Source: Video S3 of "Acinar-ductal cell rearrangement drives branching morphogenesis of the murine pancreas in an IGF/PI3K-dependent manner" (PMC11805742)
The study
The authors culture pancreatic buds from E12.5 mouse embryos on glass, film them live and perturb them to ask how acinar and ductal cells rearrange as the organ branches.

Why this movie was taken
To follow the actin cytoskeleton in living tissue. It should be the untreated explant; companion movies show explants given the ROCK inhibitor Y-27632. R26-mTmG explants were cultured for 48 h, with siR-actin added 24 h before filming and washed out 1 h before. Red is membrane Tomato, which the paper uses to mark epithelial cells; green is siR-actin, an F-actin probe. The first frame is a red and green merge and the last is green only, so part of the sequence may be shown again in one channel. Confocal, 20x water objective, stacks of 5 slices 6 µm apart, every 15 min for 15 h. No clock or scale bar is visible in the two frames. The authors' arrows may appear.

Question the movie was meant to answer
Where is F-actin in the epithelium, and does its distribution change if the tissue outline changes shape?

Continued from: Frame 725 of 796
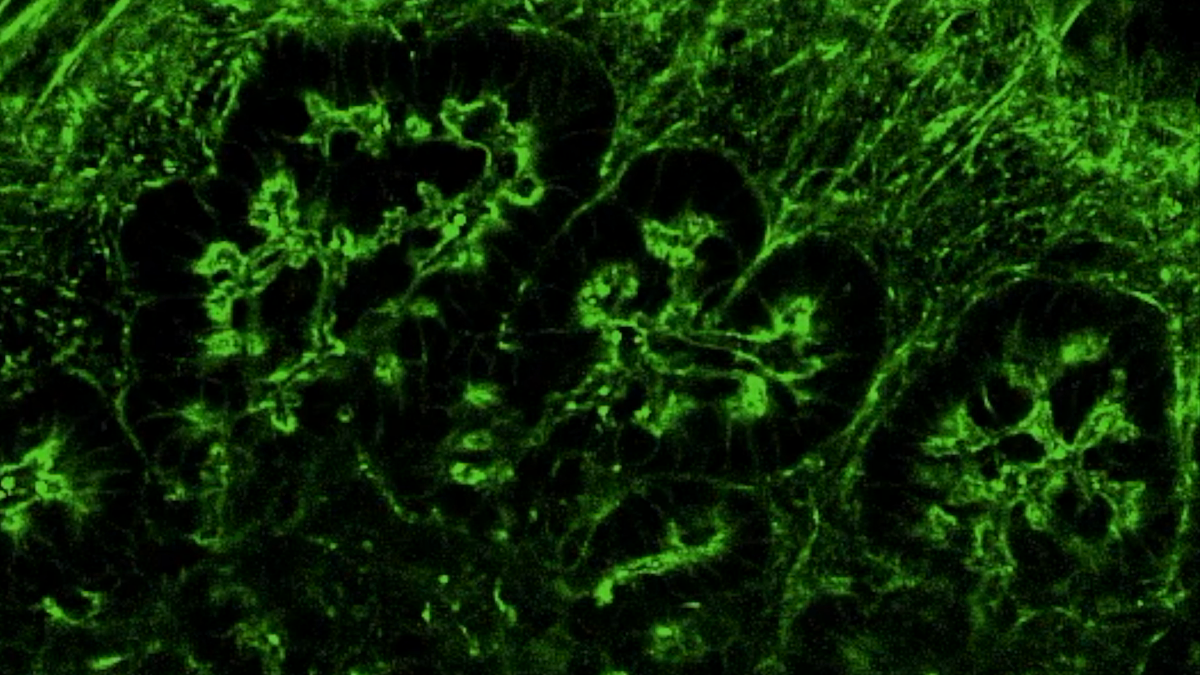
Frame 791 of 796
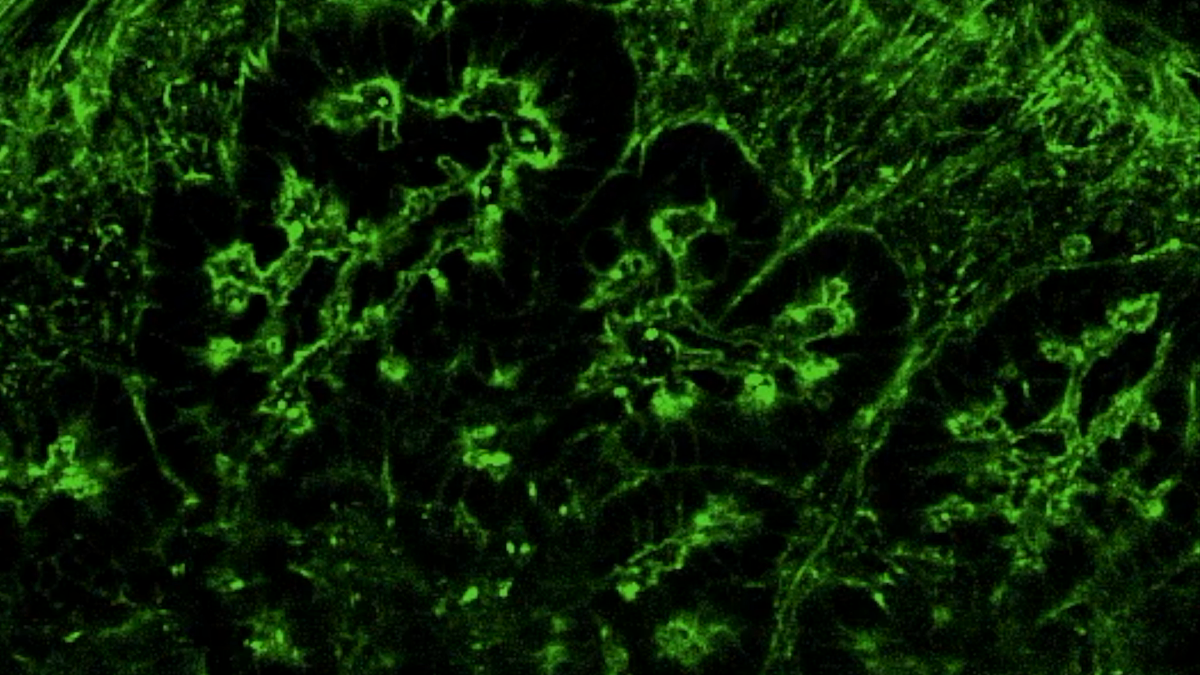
The epithelium ends the sequence with most of its F-actin still apical, and that network changes shape along with the lobes. As the far-edge lobe broadens and its dome flattens, its star-shaped network stretches into long tracts ending in a small ring near the new outline. Apical junctions probably remodel as cells rearrange, but changing focus and the field edge limit this reading.

In the largest lobe, the crest notch sharpens as a V-shaped wedge of basal actin appears in it, reaching about 1.6 to 1.8 times the neighbouring rim. Actin and curvature increase together, so local basal contraction is possible, but a mesenchymal process filling the notch would look the same. Apical clusters inside open into rings, some holding actin-rich specks, probably shed material or cell fragments.

In the second lobe, mesenchymal fibres still run into a cleft that has not deepened. The paired tract below breaks late into smaller spaces, weakening my case for one continuous lumen. Two round, actin-poor bodies flank the upper bud's apical tract, possibly mitotic cells.

As a replay, this adds detail, not independent evidence: actin distribution tracks shape, but cause remains open.

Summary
A title card labels this explant as the DMSO-treated control. Each pancreatic lobe is a polarised epithelium: tall cells face the mesenchyme basally and meet inside at F-actin-rich apices around narrow, branched lumens. Mesenchymal cells outside hold dense actin bundles. The merged sequence has 51 time points, so at 15 min each it covers about 12.5 h, not 15 h. At the start, the second lobe is one tip with a shallow notch. By about 3 h (frame 155) the notch is a slit holding a basal actin wedge, and by 6.5 h (frame 251) a deep cleft separates two buds joined at their base. The largest lobe's shoulder folds later, stepping inward before about 10 h (frame 349). Its crest notch deepens near 7 h, flattens, then sharpens from about 11 h. Meanwhile broad apical tracts become clusters, rings and small spaces, probably because lumens are remodelled as cells rearrange, although focal drift contributes. Rounded cells come and go near apices, consistent with mitosis. From about frame 436 the sequence repeats with siR-actin alone, stopping about 30 min short of the merged end and adding no independent evidence.

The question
The movie answers partly. Epithelial F-actin is concentrated apically, with faint lateral borders and a thin basal rim that may include mesenchyme (frames 61, 437). Distribution does change with outline. In the second lobe's notch, basal actin starts level with the neighbouring rim, is 1.4 times it within 45 min, and is about twice it near 3.5 h, while the slit forms and lengthens; it then thins as the cleft opens (529, 627). The crest notch gains a similar wedge when it sharpens (791), but the shoulder fold shows no consistent rise (725). Apical actin also reorganises into bud-associated clusters. This fits the authors' report that actin is recruited basally to ductal cells as clefts form, although no ductal marker is shown here. Cause is not shown: siR-actin reports filaments, not tension, mesenchyme may add to the wedge, and the signal falls after washout (mesenchyme by about 60%). In salivary gland, cleft progression needs ROCK-driven myosin contractility (PMC3836695), so contraction is a reasonable hypothesis.

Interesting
1. Two clefts gain a basal actin wedge as they sharpen, but the shoulder folds without one (529, 725, 791). There may be two ways to fold, one contractile and one passive. Separate apical foci lie behind the shoulder's bulges before it bends, but an earlier step had softened there, so they may be its remnant. Confidence is low to moderate, from three folds. Test: image myosin light chain and basal curvature in 3D across many clefts, then relax selected notches optogenetically.

2. Mesenchymal fibres run into the second lobe's cleft from its early wedge to the end (627, 725, 791). Mesenchyme might stabilise or wedge the fold, or simply fill it. Their presence is fairly clear, their role unknown. Test: label mesenchyme separately, cut the fibres by laser, and watch whether the cleft relaxes.

3. The Tomato-rich patch at the cleft floor (251) resolves into wedge-shaped cells whose narrow basal ends meet there, beside obliquely cut membrane. They could be ductal cells reaching the cleft. Shape is fairly clear, identity uncertain. Test: repeat with a ductal reporter, finer z-stacks, and laminin staining after filming.

